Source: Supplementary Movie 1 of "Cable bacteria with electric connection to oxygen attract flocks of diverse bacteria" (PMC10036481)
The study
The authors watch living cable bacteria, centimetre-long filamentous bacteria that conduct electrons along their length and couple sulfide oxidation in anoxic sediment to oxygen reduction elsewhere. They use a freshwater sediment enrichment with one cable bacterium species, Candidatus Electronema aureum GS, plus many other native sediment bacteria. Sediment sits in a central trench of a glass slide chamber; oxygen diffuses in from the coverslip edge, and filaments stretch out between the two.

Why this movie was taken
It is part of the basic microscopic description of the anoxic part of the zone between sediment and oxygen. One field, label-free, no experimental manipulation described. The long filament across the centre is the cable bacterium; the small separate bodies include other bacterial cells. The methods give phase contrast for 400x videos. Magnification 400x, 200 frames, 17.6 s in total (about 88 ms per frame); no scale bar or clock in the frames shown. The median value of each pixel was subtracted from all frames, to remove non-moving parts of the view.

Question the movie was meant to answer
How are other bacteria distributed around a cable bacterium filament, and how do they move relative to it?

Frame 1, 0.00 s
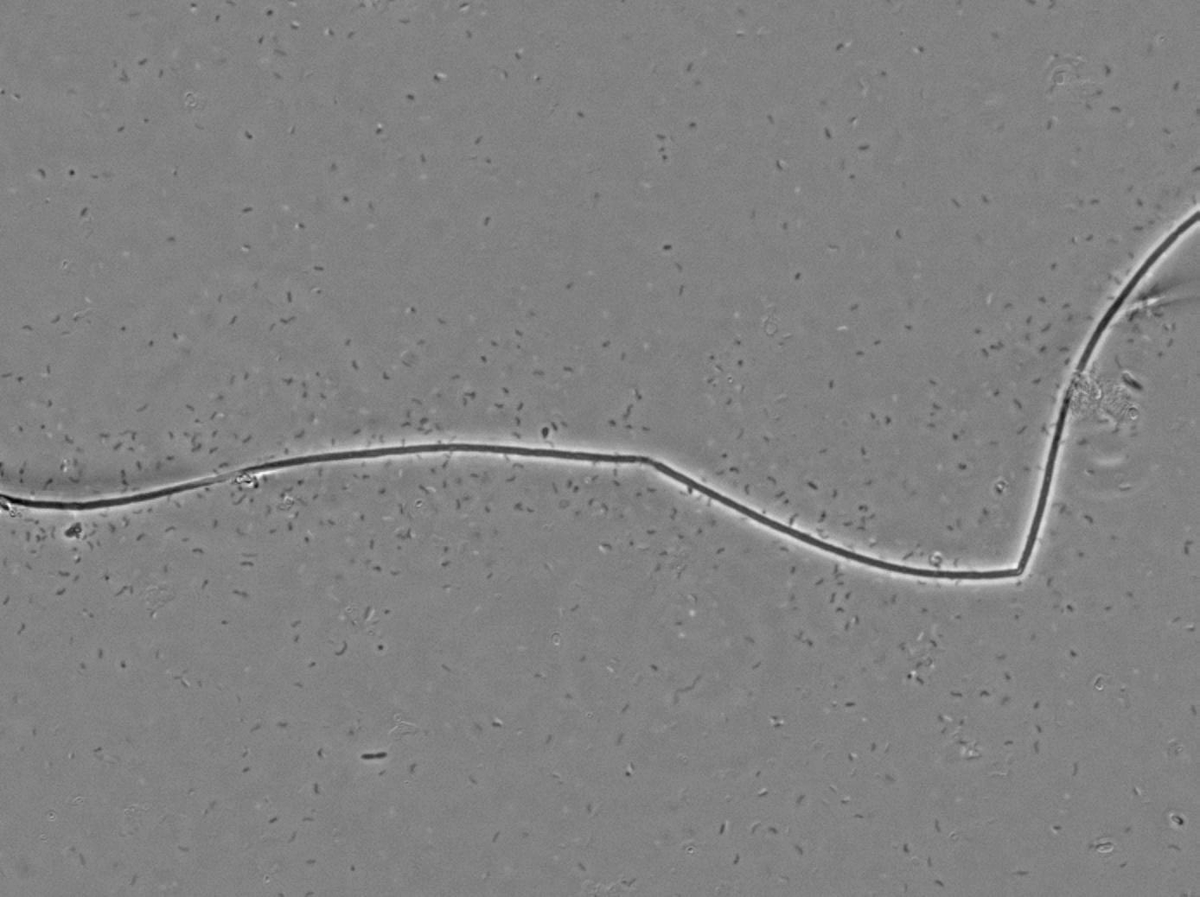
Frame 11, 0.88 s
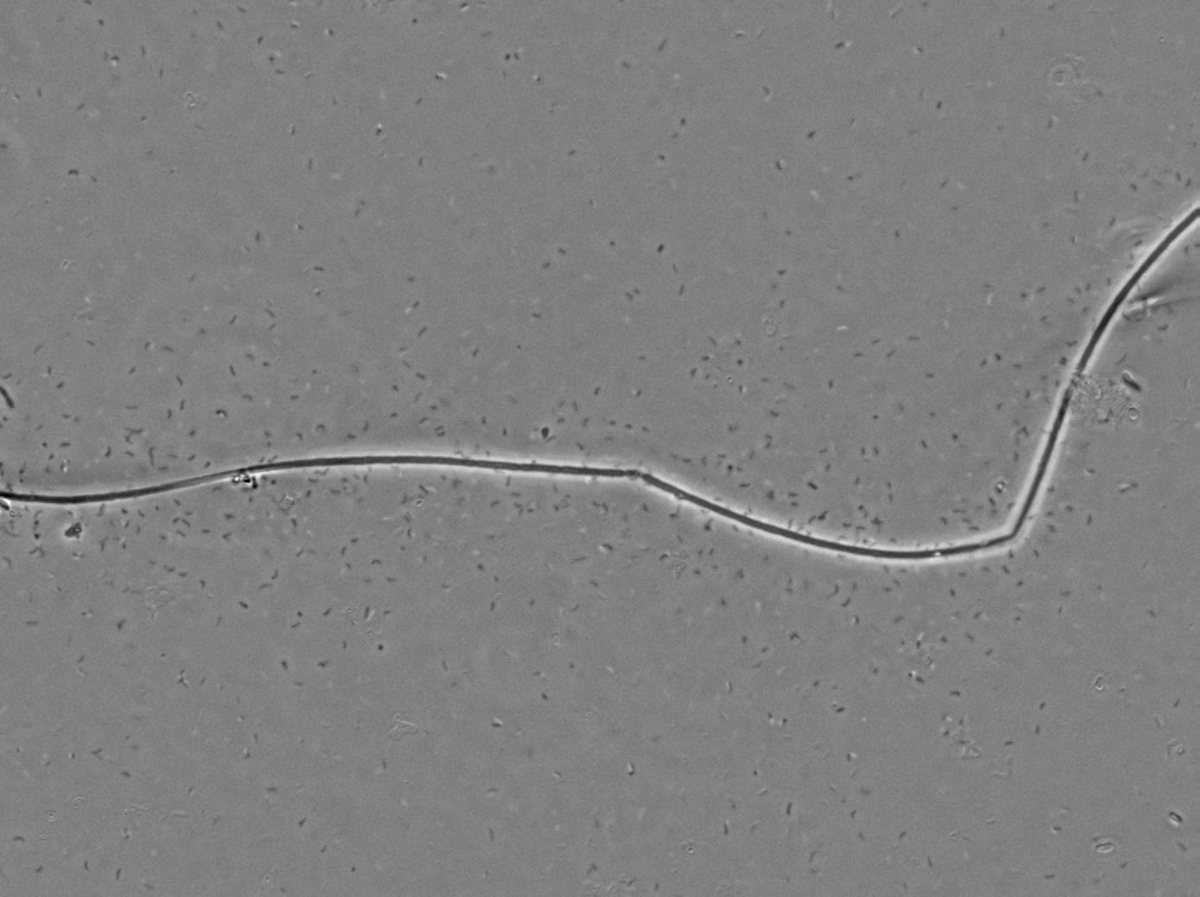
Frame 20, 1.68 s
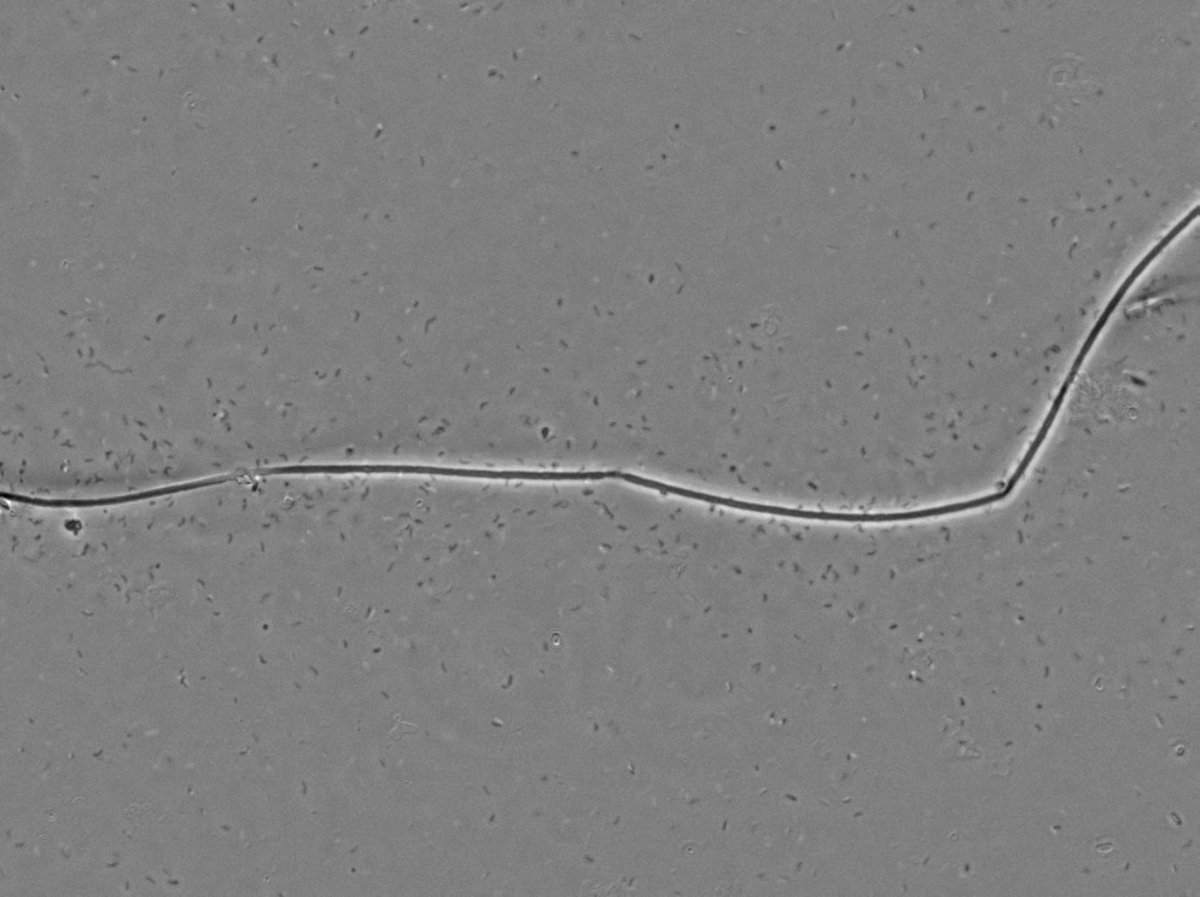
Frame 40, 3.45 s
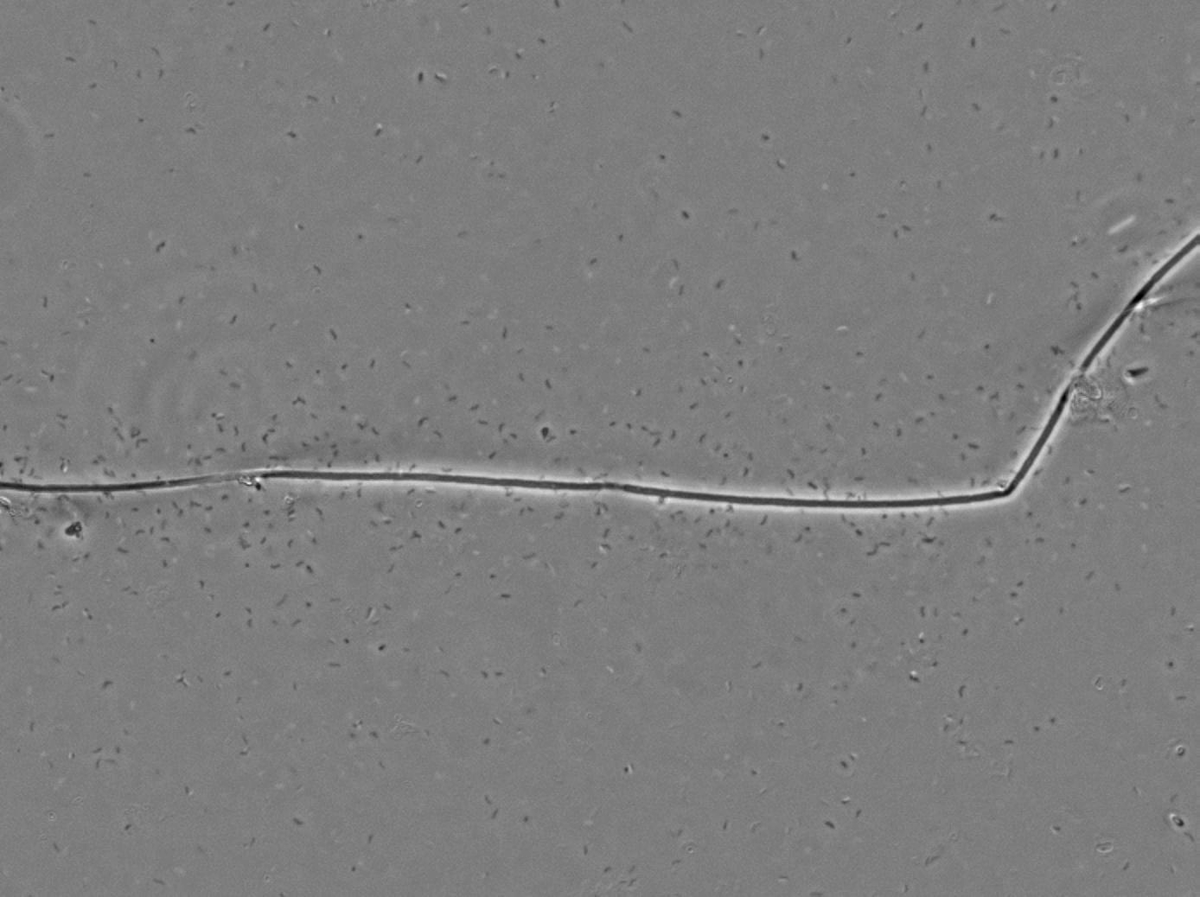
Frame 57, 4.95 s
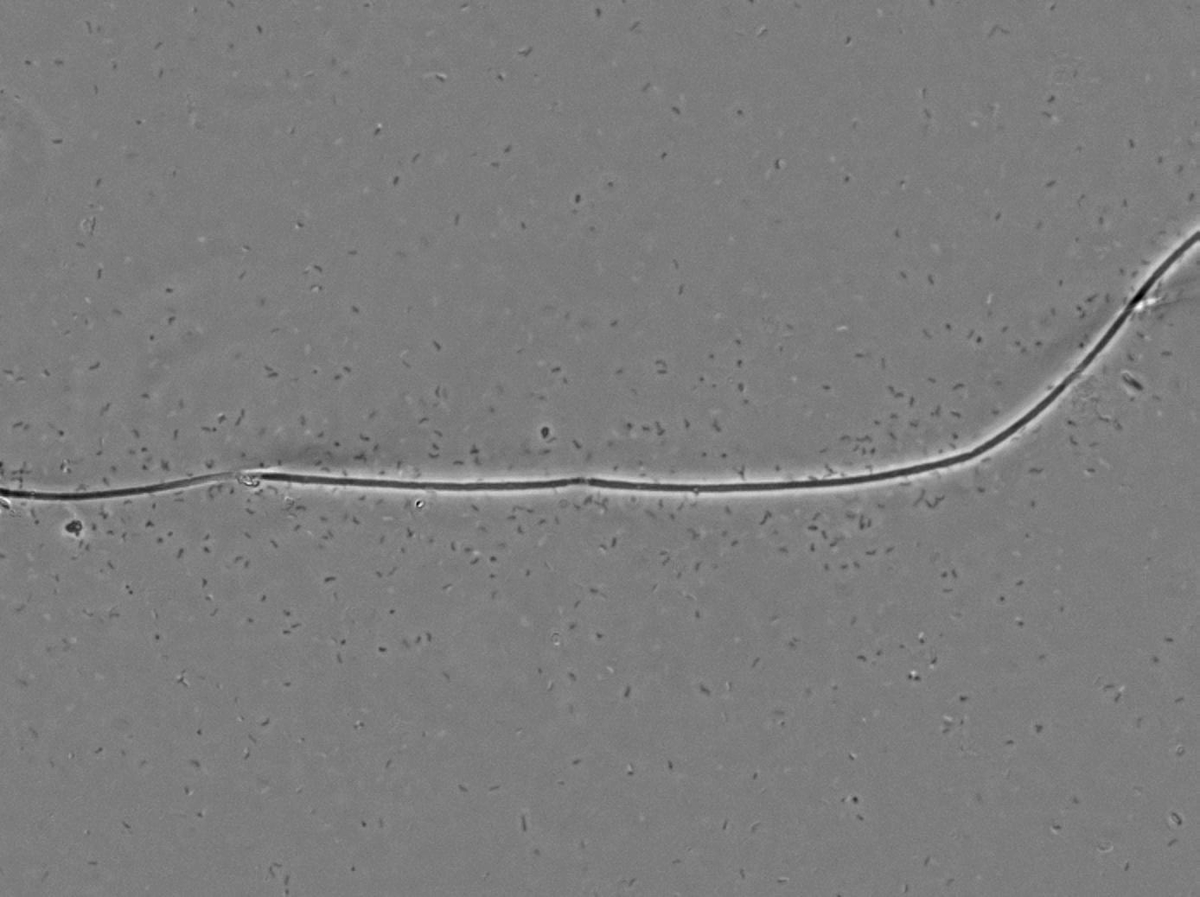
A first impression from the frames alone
The moving filament acts as a natural step test: the halo recentres within about a second. The bend swings away early and comes back later, so the same water is first near, then far from, then near the filament. Notes report that water it left lost most of its cells and water it approached filled, with a lag of about 0.5 to 1 s. The background describes no experimental manipulation, yet this motion probes how long the attraction persists. So short a memory suggests a field that is renewed or removed quickly around the filament (small diffusing molecule, rapid re-oxidation or consumption) and swimmers that turn back within a second. A slowly built, long-lived plume should leave a ghost crowd along the old path. Fluid dragged sideways by the filament could carry part of the crowd and must be excluded.

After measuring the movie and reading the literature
Bacterial crowd keeps up with a moving filament
In one movie of one living cable bacterium, the cloud of small bacteria around it shifts with it when it sweeps sideways, a few tenths of a second behind; swimming is the likeliest reason but is not proven, and any ordinary small dissolved molecule could be the cue.

The decisive controls are absent: no beads at filament height, no moved filament, no second movie. What follows is one filament sweeping once up and down.

A living cable bacterium swings sideways through its own crowd of swimming bacteria, over about 17 µm, typically at 1.6 µm/s (scale from Fig. 1A). If the attraction left a lasting trail, cells should linger on the old path. Water it left falls from 12 to about 2 counted cells; water it approached doubles, then empties. Refilling on return is incomplete, and the halo thins with time.

I fitted every detected cell to a halo centred on the filament's earlier position. The best delay is 0.2-0.3 s. In 1.1 s blocks, 0.3 s beats 1.0 s in 14 of 15, or 10 of 15 when cells within 60 px are dropped; it beats zero in only 11 and 9. Fast tracked cells alone give 0.3 s, but beyond 60 px they leave the lag open up to 1.8 s, and rise and fall disagree. So the inner crowd follows with a lag of 0-0.6 s. The observation stands, somewhat faster than first read.

Why it follows is less certain. Jiggling particles beyond 30 px are carried by only about 2-4% of filament motion, but swimmers within 30 px move instantly by about 40%. Slow particles may sit near glass, so drag is not excluded. When the filament recedes, 190 of 337 swimmer tracks move net toward it and 144 away; their mean drift, 6.4 px/s, is a quarter of the filament's 24.3 px/s. Tracked steering is therefore present but insufficient; untracked fast cells, other focal planes or drag supply the rest. Random mixing alone fails: the simulated halo flattens to 1.3 against 6.6 observed. My steering models lag more than the real crowd, 0.45-1.5 s, and match it incompletely.

The interpretation goes too far on the field. Pure diffusion without removal relaxes within 0.05-0.1 s at the paper's own diffusion coefficients, and within 0.5 s at 50 µm2/s. The movie disfavours a slow macromolecular trail; it does not show re-oxidation or consumption.

The source paper calculates mediator turnover below 2 s and reports dispersal about 13 s after cutting. Its text, Figs 1, 2 and S2 show no following of a moving filament, and Methods exclude frames of rapid filament motion. Movie 2 jumps at the cut. Following a moving source is a known class. This is a modest new case.

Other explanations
1. Fluid drag or pushing. For: instant co-motion of swimmers at 18-30 px (0.42); strong long-range drag in a simulation cuts its lag from 1.5 to 0.6 s; swimmer slopes at 40-60 px of 0.18-0.23 ±0.07-0.09 over 5 frames. Against: Brownian-like slopes 0.02-0.06. Caveat: these may lie near glass and under-report drag at filament height. Main cause ~20%; contributor within 30 px likely.
2. Random mixing alone. Against: cannot refill approached water or keep the halo sharp. <2%.
3. Exchange with cells above and below focus. Probably helps fill and empty water quickly; included in the 3D simulations, not observed. Compatible with steering; as the dominant visible process ~10%.
4. Image artefact. Against: no splice; all-cell lag survives d>60 px and static masking. For: support weakens there, to 10 of 15 blocks. ~3%.
5. Long-lived plume or slime trail. Against: ~1 s lags lose in 10-14 of 15 all-cell blocks, and D of about 20 µm2/s or less without removal would add >1 s. ~7%; fast cells beyond 60 px do not exclude it (95% up to 1.8 s).

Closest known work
Nearest opened: PMC10036481 (source). Same: flock, chemotaxis, rapid mediator turnover argued from cutting and calculation. Left as new: a measured lag of the flock behind natural filament motion, and a diffusion bound on the cue.
PMC9998039 (opened, matched passages): long-term flocks; no following found.
PMC11748539 (opened, matched passages): genes of candidate flockers, shuttle hypothesis; no motion analysis found.
PMC12173485 (opened, matched passages): model of swimmers tracking moving food; cites Barbara & Mitchell 2003, 'Bacterial tracking of motile algae' (not opened), which makes following a moving source a known class.
PMC6422982 (abstract only): hydrodynamic capture around a moving source, relevant to drag.
PMC11361709: opened, no matching passage.

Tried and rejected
Per-window centroid offsets (0.13-0.19 s): attenuated by the symmetric window, support only. Classing tracks by total speed can bias against dragged particles; redone on motion parallel to the filament. Single-phase lags disagree (0.5 s and -0.2 s), possibly static asymmetry, untested. Per-block best lags scatter from -0.6 to 1.5 s for all cells, so only pooled values are used. Movie 2 kinetics abandoned for the field jump. Simulations (one speed, sign-only sensing) used for ranking, not fitting.

